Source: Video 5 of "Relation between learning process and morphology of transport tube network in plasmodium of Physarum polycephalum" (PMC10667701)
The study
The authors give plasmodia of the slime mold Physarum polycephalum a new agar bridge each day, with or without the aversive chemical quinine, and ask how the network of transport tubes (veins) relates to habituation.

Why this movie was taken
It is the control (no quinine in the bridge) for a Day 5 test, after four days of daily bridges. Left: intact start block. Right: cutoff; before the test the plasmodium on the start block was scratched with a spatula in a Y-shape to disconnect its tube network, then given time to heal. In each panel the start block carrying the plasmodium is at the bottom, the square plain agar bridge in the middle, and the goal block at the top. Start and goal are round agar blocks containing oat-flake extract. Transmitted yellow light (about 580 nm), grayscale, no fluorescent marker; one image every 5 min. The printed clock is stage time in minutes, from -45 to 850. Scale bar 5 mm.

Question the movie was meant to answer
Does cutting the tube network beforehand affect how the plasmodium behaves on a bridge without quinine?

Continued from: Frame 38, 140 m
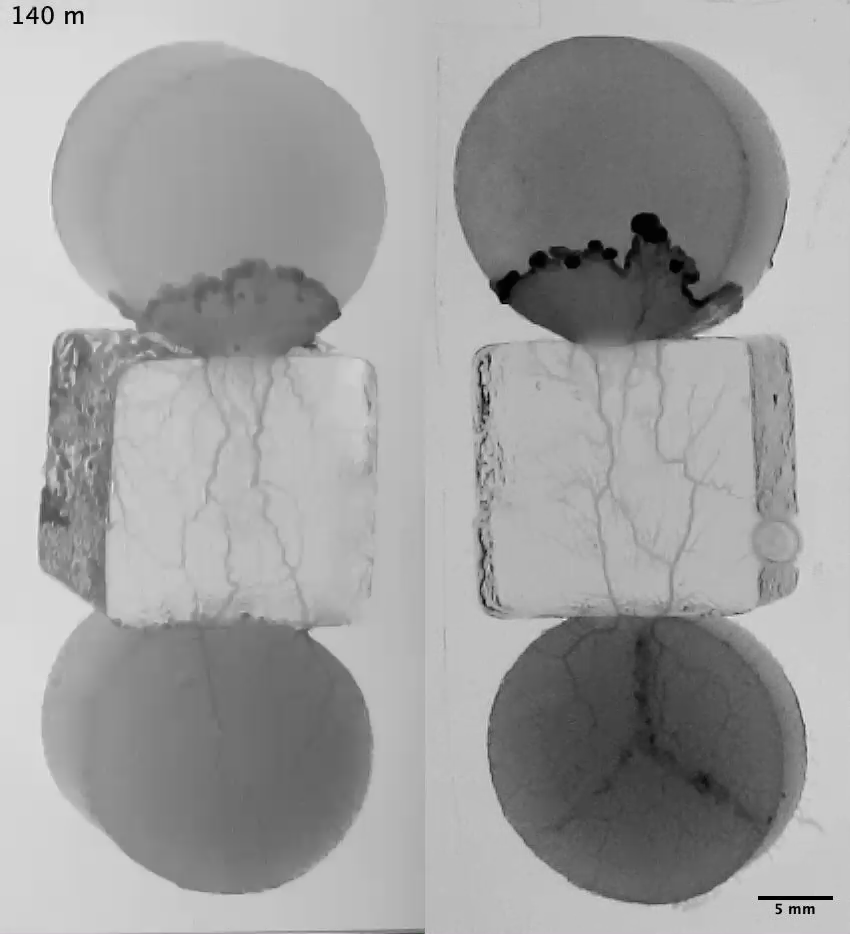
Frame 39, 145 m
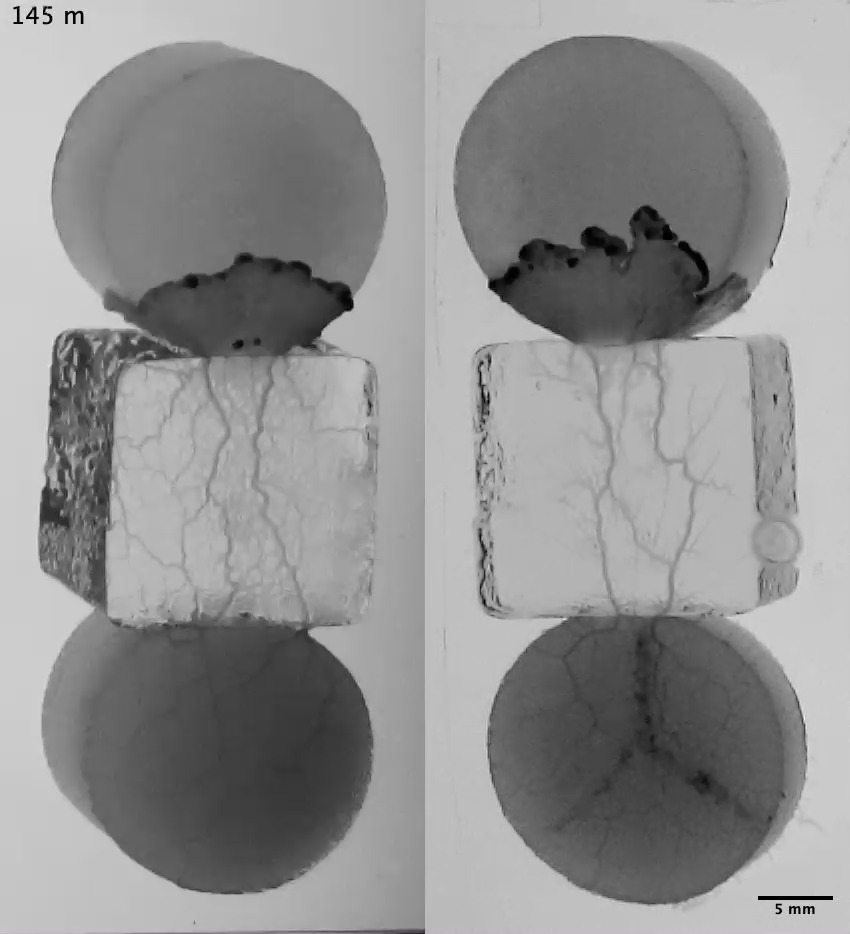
The cut plasmodium is now spreading its push across the front instead of through one lobe. The leading lobe gains only about 0.5 mm and its solid dense tip breaks into smaller patches, while two neighbouring lobes swell and advance about 1 mm each and one flank gains a dense rim. Endoplasm is probably being shared among competing fronts, as local softening and contraction shift where it flows. Its bridge and start-block veins barely change, so existing channels suffice.

The intact plasmodium's fan advances about 0.4 mm, with dense tips along its rim. Two dense clumps appear near its contact with the bridge, perhaps protoplasm arriving through the central trunks. One of these trunks is now traceable from start to goal.

Its bridge sheet is clearing fast: at matched brightness the agar between the veins is paler than 10 minutes ago, and the sheet now leaves a fine mesh between the trunks. The cell is withdrawing material into its veins, so pruning is well under way, later than in the cut plasmodium.

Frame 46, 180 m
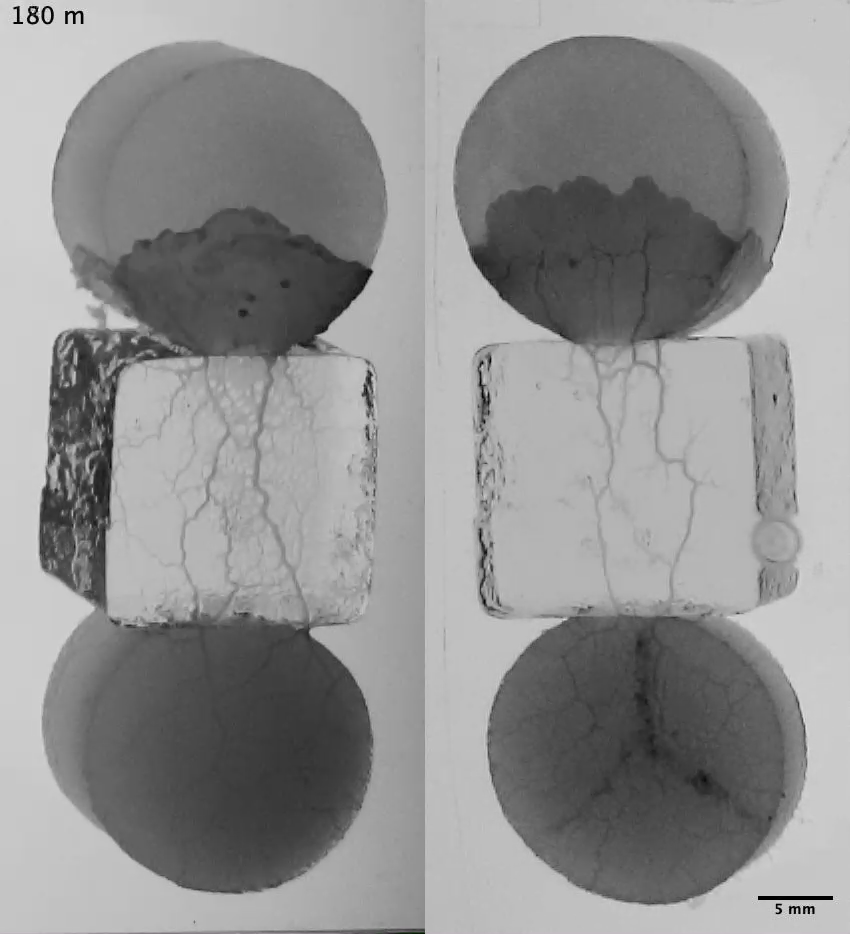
Both plasmodia are turning lobed fronts into fuller sheets and narrowing the supply lines behind them. In the cut plasmodium, the dense tips dissolve within about 10 minutes and cytoplasm fills the clefts: the lagging lobes gain about 3 mm, the former leader only 2 mm, leaving an almost even, scalloped front. Branching veins then appear inside this sheet, aimed at the lobes, as expected where flow carves channels through settled protoplasm. On the bridge, the diagonal link between the two trunks nearly vanishes while an arched one forms near the goal. The separate sector supplies can therefore now mix at the destination, with no continuous vein yet visible across the wound.

The intact plasmodium gains about 3 mm, in spurts. At the end, a paler sheet spills past its dense rim, probably endoplasm breaking through softened cortex. Its right-hand trunk thickens; the left trunk shifts supply into the side vein as its former lower course fades, now better evidence of rerouting. The dense clumps near its contact fade as others appear deeper in the fan, so cytoplasm is still being redistributed there.

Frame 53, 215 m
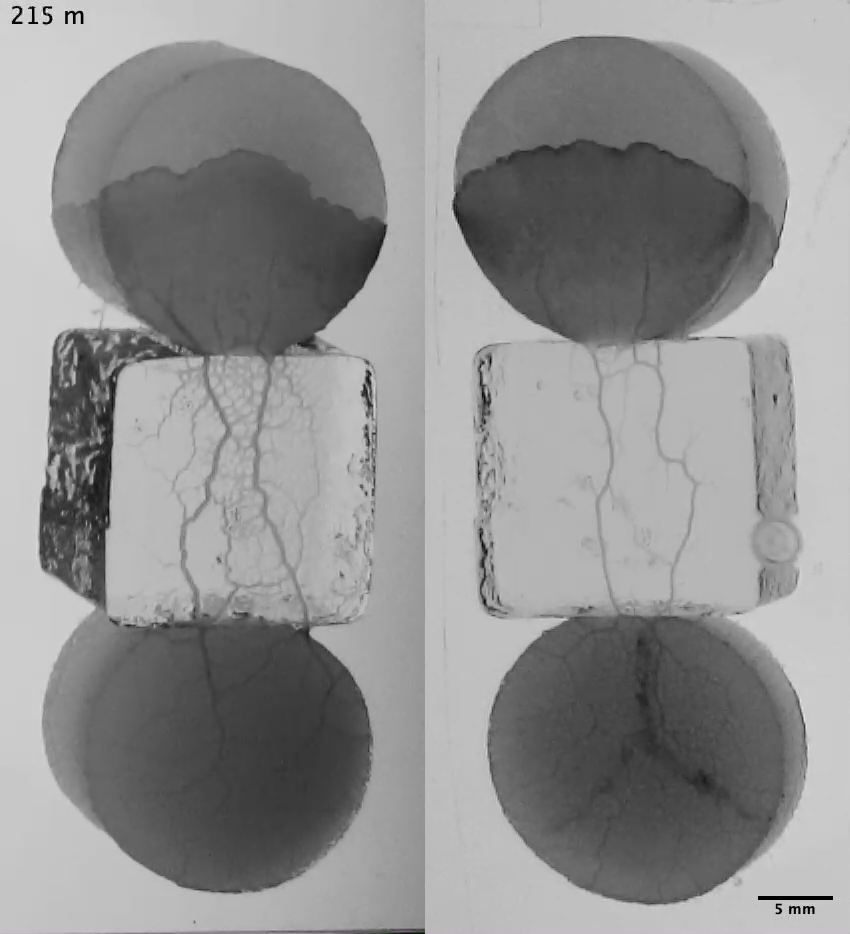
Both plasmodia now fill their goal blocks as broad fronts, and the intact one has erased the cut one's lead: each reaches roughly 13 to 14 mm past the bridge contact. The cut plasmodium almost stalls until about 195 min while a thick transverse vein links the channels inside its fan. As the front moves again, clefts fill, that vein fades into the darker sheet and cytoplasm concentrates along the rim and flanks. The pause was probably redistribution between lobes rather than failing supply, although feeding could also slow it. Its bridge network sheds small links near the goal but keeps both trunks; the wound remains dense without a clear crossing vein.

The intact plasmodium advances more steadily, about 4 mm (0.1 mm/min). Its fan clumps disperse while veins appear pointing toward the lobes. Its left trunk thickens along the side vein, and the central start-block vein feeding it strengthens too, supporting flow-driven reinforcement. A fine mesh persists, so it retains more alternative routes than the cut plasmodium.

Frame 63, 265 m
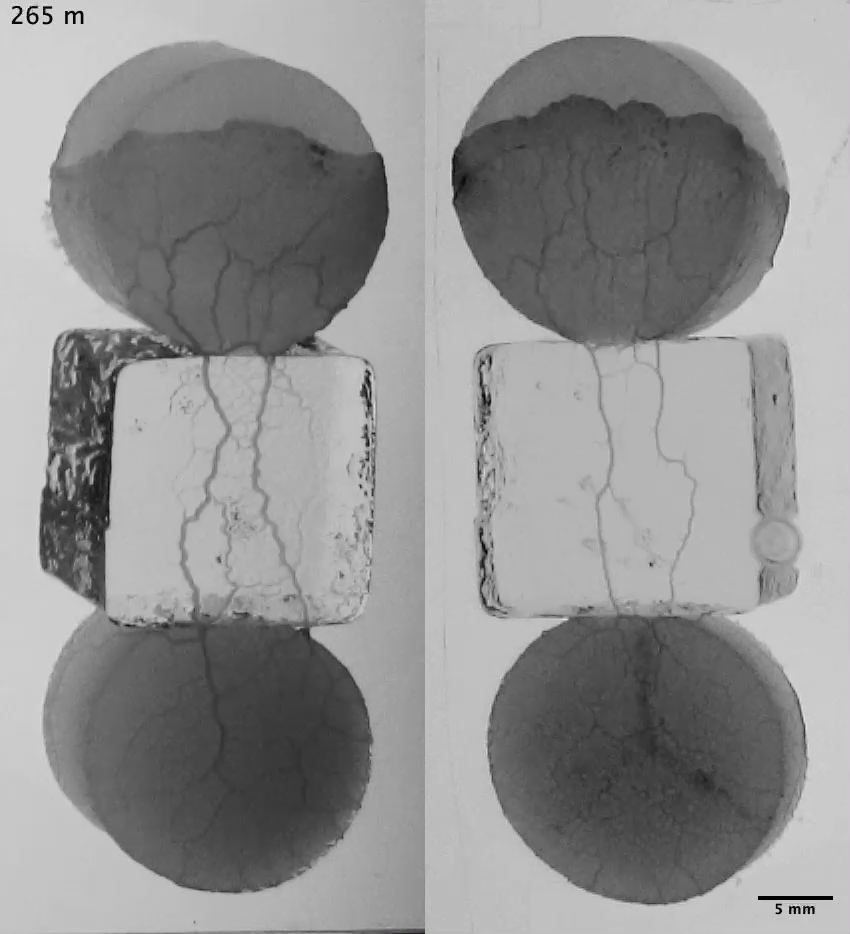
Both plasmodia are turning the sheets on their goal blocks into vein-drained territory while their fronts continue outward. In the cut plasmodium, dense clumps gather along the front by 225 to 230 min, then concentrate near its centre by 240 min as advance stays slow, about 1 mm in 25 minutes. A branching network emerges behind them, the clumps dissolve, and the front then gains about 2 mm as smooth lobes. Cytoplasm probably piled up at a stiff or congested margin until softened cortex and new channels let it spread.

The intact plasmodium follows a similar sequence about 10 minutes later, with weaker clumping. Its lagging flanks gain at least as much as its centre, levelling the front, so the cut plasmodium again leads slightly. As its goal veins emerge, its left bridge trunk, thin at 240 min, thickens sharply and becomes jagged by 260 min, probably filling and lengthening between fixed points. Its bridge mesh is sparser, reducing the spare routes I noted earlier. The cut plasmodium's right trunk and arched link thin, perhaps because the new fan network carries more of the mixing. No vein clearly crosses its wound.

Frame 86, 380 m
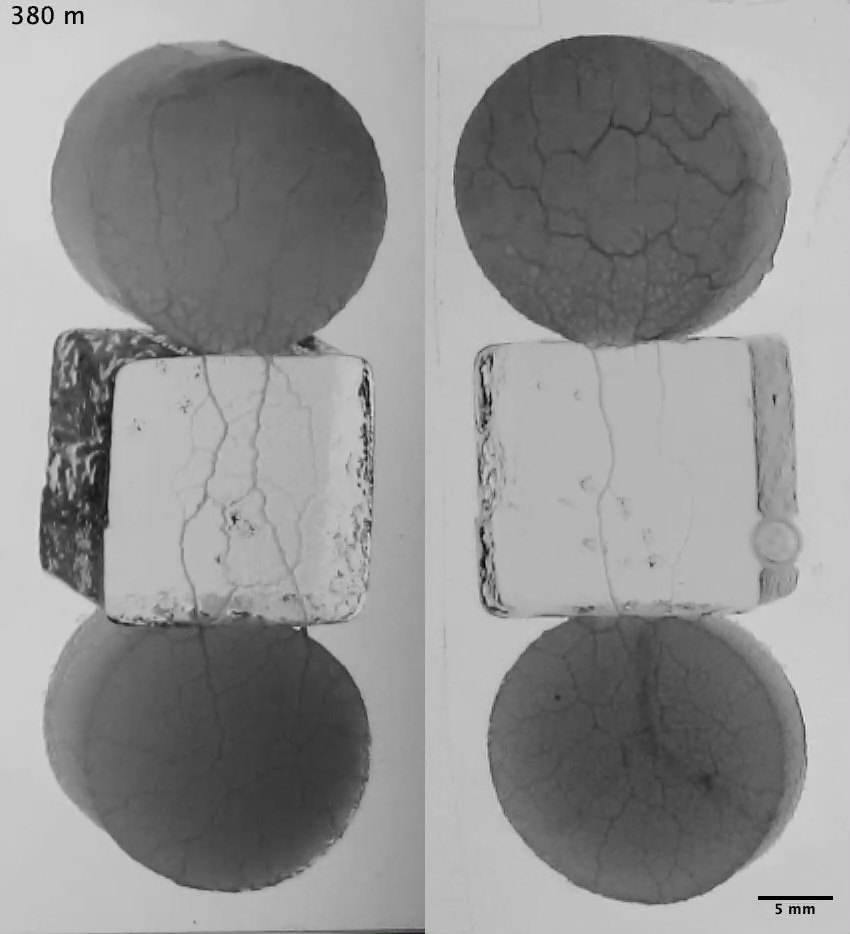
Both plasmodia finish covering their oat-extract blocks, then change from advancing fronts into territories to be fed and drained. The cut plasmodium fills its block by about 325 min and the intact one only near 380 min, so the cut cell's lead widens again. Fan veins blur into a smooth sheet as each front surges (about 285 min in the cut cell, 305 min in the intact one), then reappear. Endoplasm probably floods the sheet, then flow recarves channels. The intact front also piles into dense clumps at 325 to 340 min before spreading on.

With no front left to feed, the cut plasmodium's goal sheet blurs once more near 360 min, then gains thick, winding transverse veins by 380 min, probably exchanging cytoplasm across the block. Pale perforations near each bridge contact suggest the sheet is thinning there. Both of the cut cell's bridge trunks thin, the right one almost vanishing, leaving one main route; the intact cell loses mesh but keeps two trunks and side loops. The cut cell's wound arms largely blend into veined sheet. From about 350 min a thin vein from its left sector seems to pass the inner end of the lower-left arm into the far sector, the first good candidate for reconnection.

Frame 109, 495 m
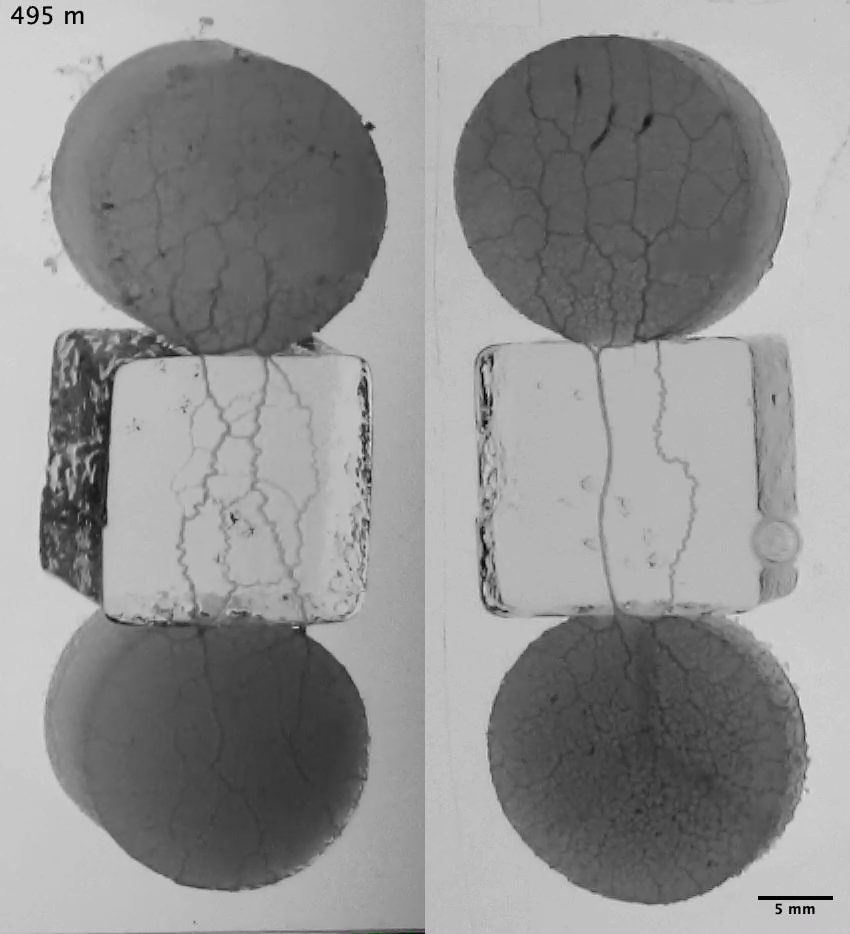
Both plasmodia are reconnecting their food territories through the bridge and starting to explore again. In the cut plasmodium, transverse goal veins give way by about 440 min to longitudinal ones converging on the bridge, whose main trunk thickens. Dense swellings then form along distal veins, perhaps cytoplasm stalled in poorly draining ends. Its start-block sheet turns clumpy, most densely near 455 min, then settles into a fine mesh with small rim lobes; cytoplasm may be returning there, but net flow direction is not visible.

The intact plasmodium's perforated zone resolves into several trunks at its bridge contact. Dense lobes appear on its goal block from about 435 min and some leave the edge, perhaps because the food there is declining.

Its bridge veins and side loops, at their thinnest near 435 min, refill and turn wavy by about 470 min, probably lengthening or buckling between anchored ends. The cut cell's right trunk does the same by 490 to 495 min, so its "near vanishing" was reversible thinning, not loss.

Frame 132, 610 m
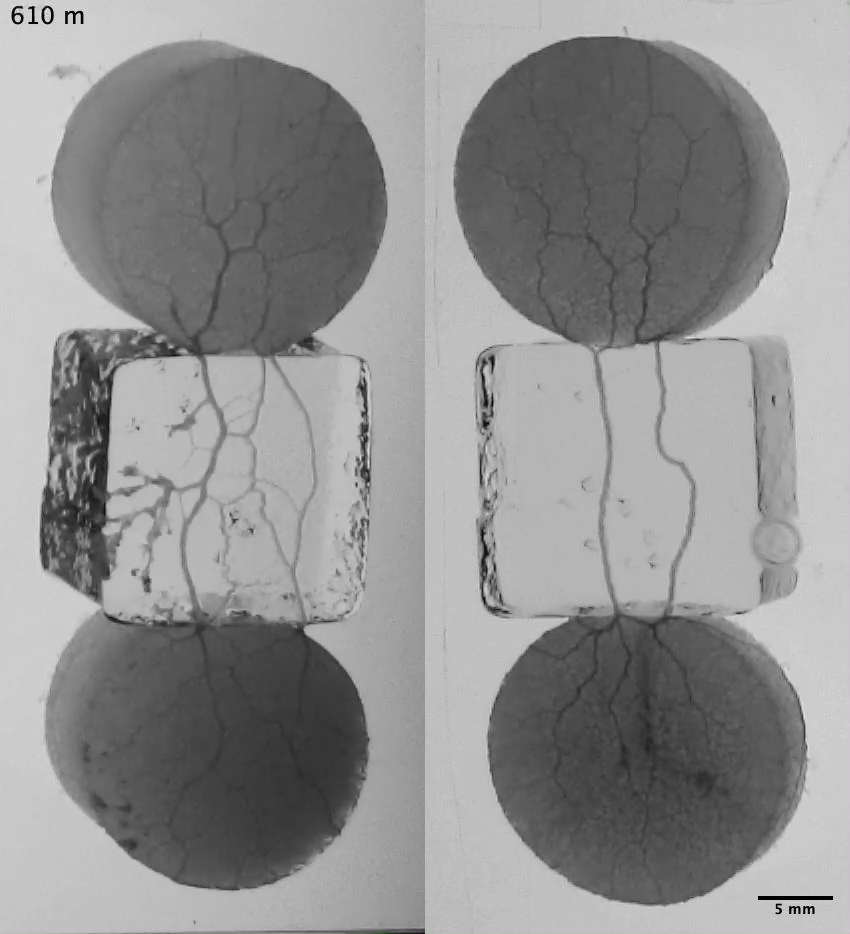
Both plasmodia are concentrating transport between their food territories into fewer, stouter veins, and only the intact one sends new fronts across bare bridge agar. Its wavy veins straighten by about 535 to 555 min, supporting reversible slack, perhaps taken up by cortical tension. Two dense buds form on thin side veins by 530 min. The lower one branches and reaches the bridge edge by about 590 min, some 4 mm at roughly 0.07 mm/min, while the upper stalls and thins, as if losing competition for endoplasm. Its left trunk and outer right vein thicken while the central route thins, so the earlier strengthening of all routes did not last. Clumps reaching its start-block rim suggest exploration there too.

The cut plasmodium now has veins across its wound. At about 520 min one from the left sector curves across the lower-left arm into the far sector, and by 580 min a straighter one runs from the bridge contact past the junction into that sector. Connected channels through the healed wound are therefore likely, although flow in them is not resolved. Both bridge trunks fill to a peak near 540 min, the right one straightening afterwards, so two strong routes return. Its distal goal swellings dissolve by about 585 min, and start-block veins blur into mesh near 555 min, then return, probably as cytoplasm is redistributed.

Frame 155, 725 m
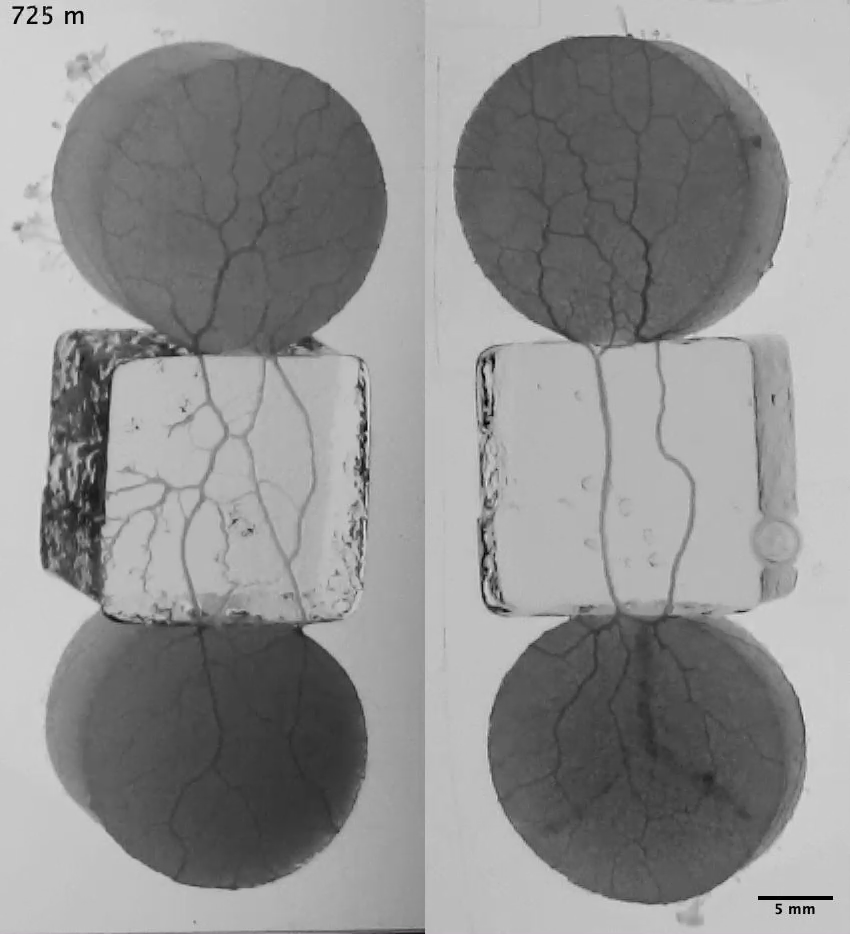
The intact plasmodium is ending its search of the empty bridge, and both plasmodia send small fronts off the agar blocks, probably because the food is running down. The intact plasmodium's bridge buds fail: their dense fans drain from about 630 min, leaving a bare tree of thin veins, while its start-block rim clumps also vanish by 665 min. From about 650 min, pale fans spread beyond its goal block instead. Its central route, which I had described as losing out, straightens and becomes a stout trunk by 665 min, while neighbouring mesh fades and the left trunk thins somewhat by 725 min. Supply is probably being divided among routes again.

The cut plasmodium keeps both bridge trunks, extends veins toward its goal rim and puts out small fronts there and, by 725 min, below its start block. The Y-shaped wound shows again as dark bands, so its earlier blending did not mean the scar had gone. The vein past the inner end of the lower-left arm still runs into the far sector, so a connection can form while the old wound line persists.

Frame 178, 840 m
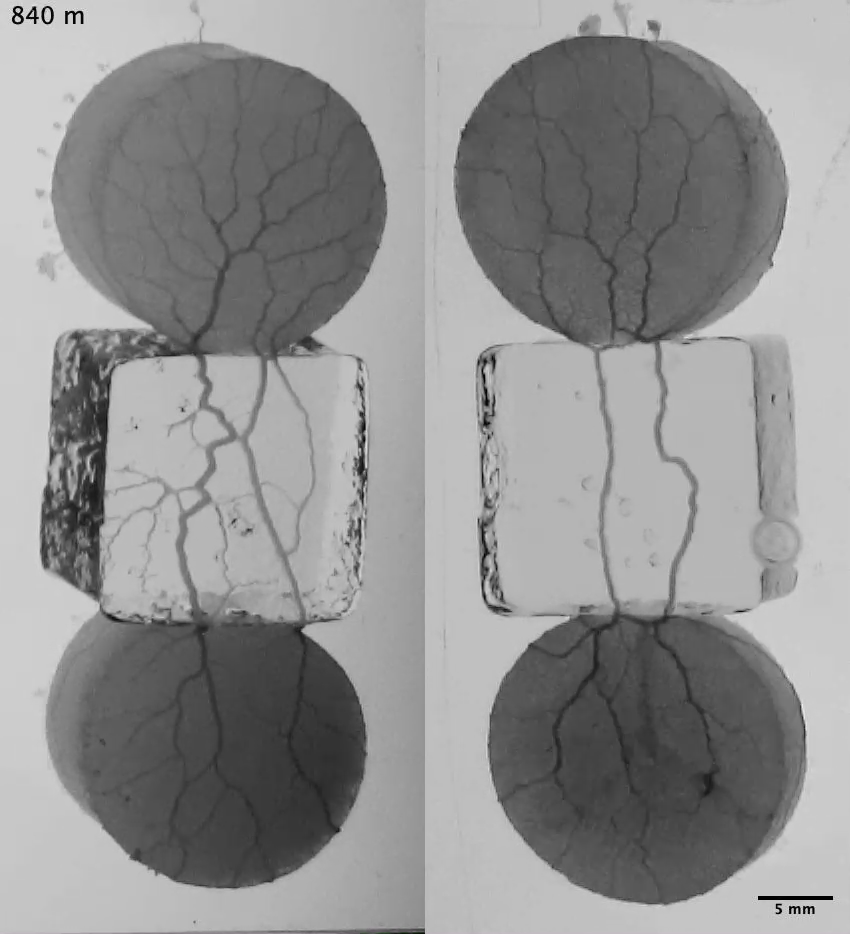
Both plasmodia are refilling their main bridge routes while most fronts beyond the agar blocks fail. The intact plasmodium's large pale goal-side fans shrink to remnants by 840 min, and the cut plasmodium's front below its start block spreads until about 765 min, then withdraws; only small fronts persist at the goal tips.

In the intact plasmodium, the central trunk thickens strongly and the left one only modestly as the outer right vein and failed side tree thin, so flow is probably concentrating in two routes. The left trunk starts to zigzag by about 740 min, before it refills, and is sharply bent by 800 min. The cut plasmodium's trunks first thin, then widen, and the right one turns wavy by 840 min. Filling could lengthen and buckle that tube, but bending without widening in the left trunk means growth, longitudinal slack or compression must also be considered.

The cut plasmodium's goal clumps peak near 800 min and dissolve as transverse veins give way to longitudinal ones, probably draining toward the bridge. The vein across the lower-left arm fills strongly near 750 min, thins, then returns. Start-block veins later thicken on both sides of the wound and its bands fade. One stout vein ends at a clump in the lower-right arm, where reconnection remains unproven.

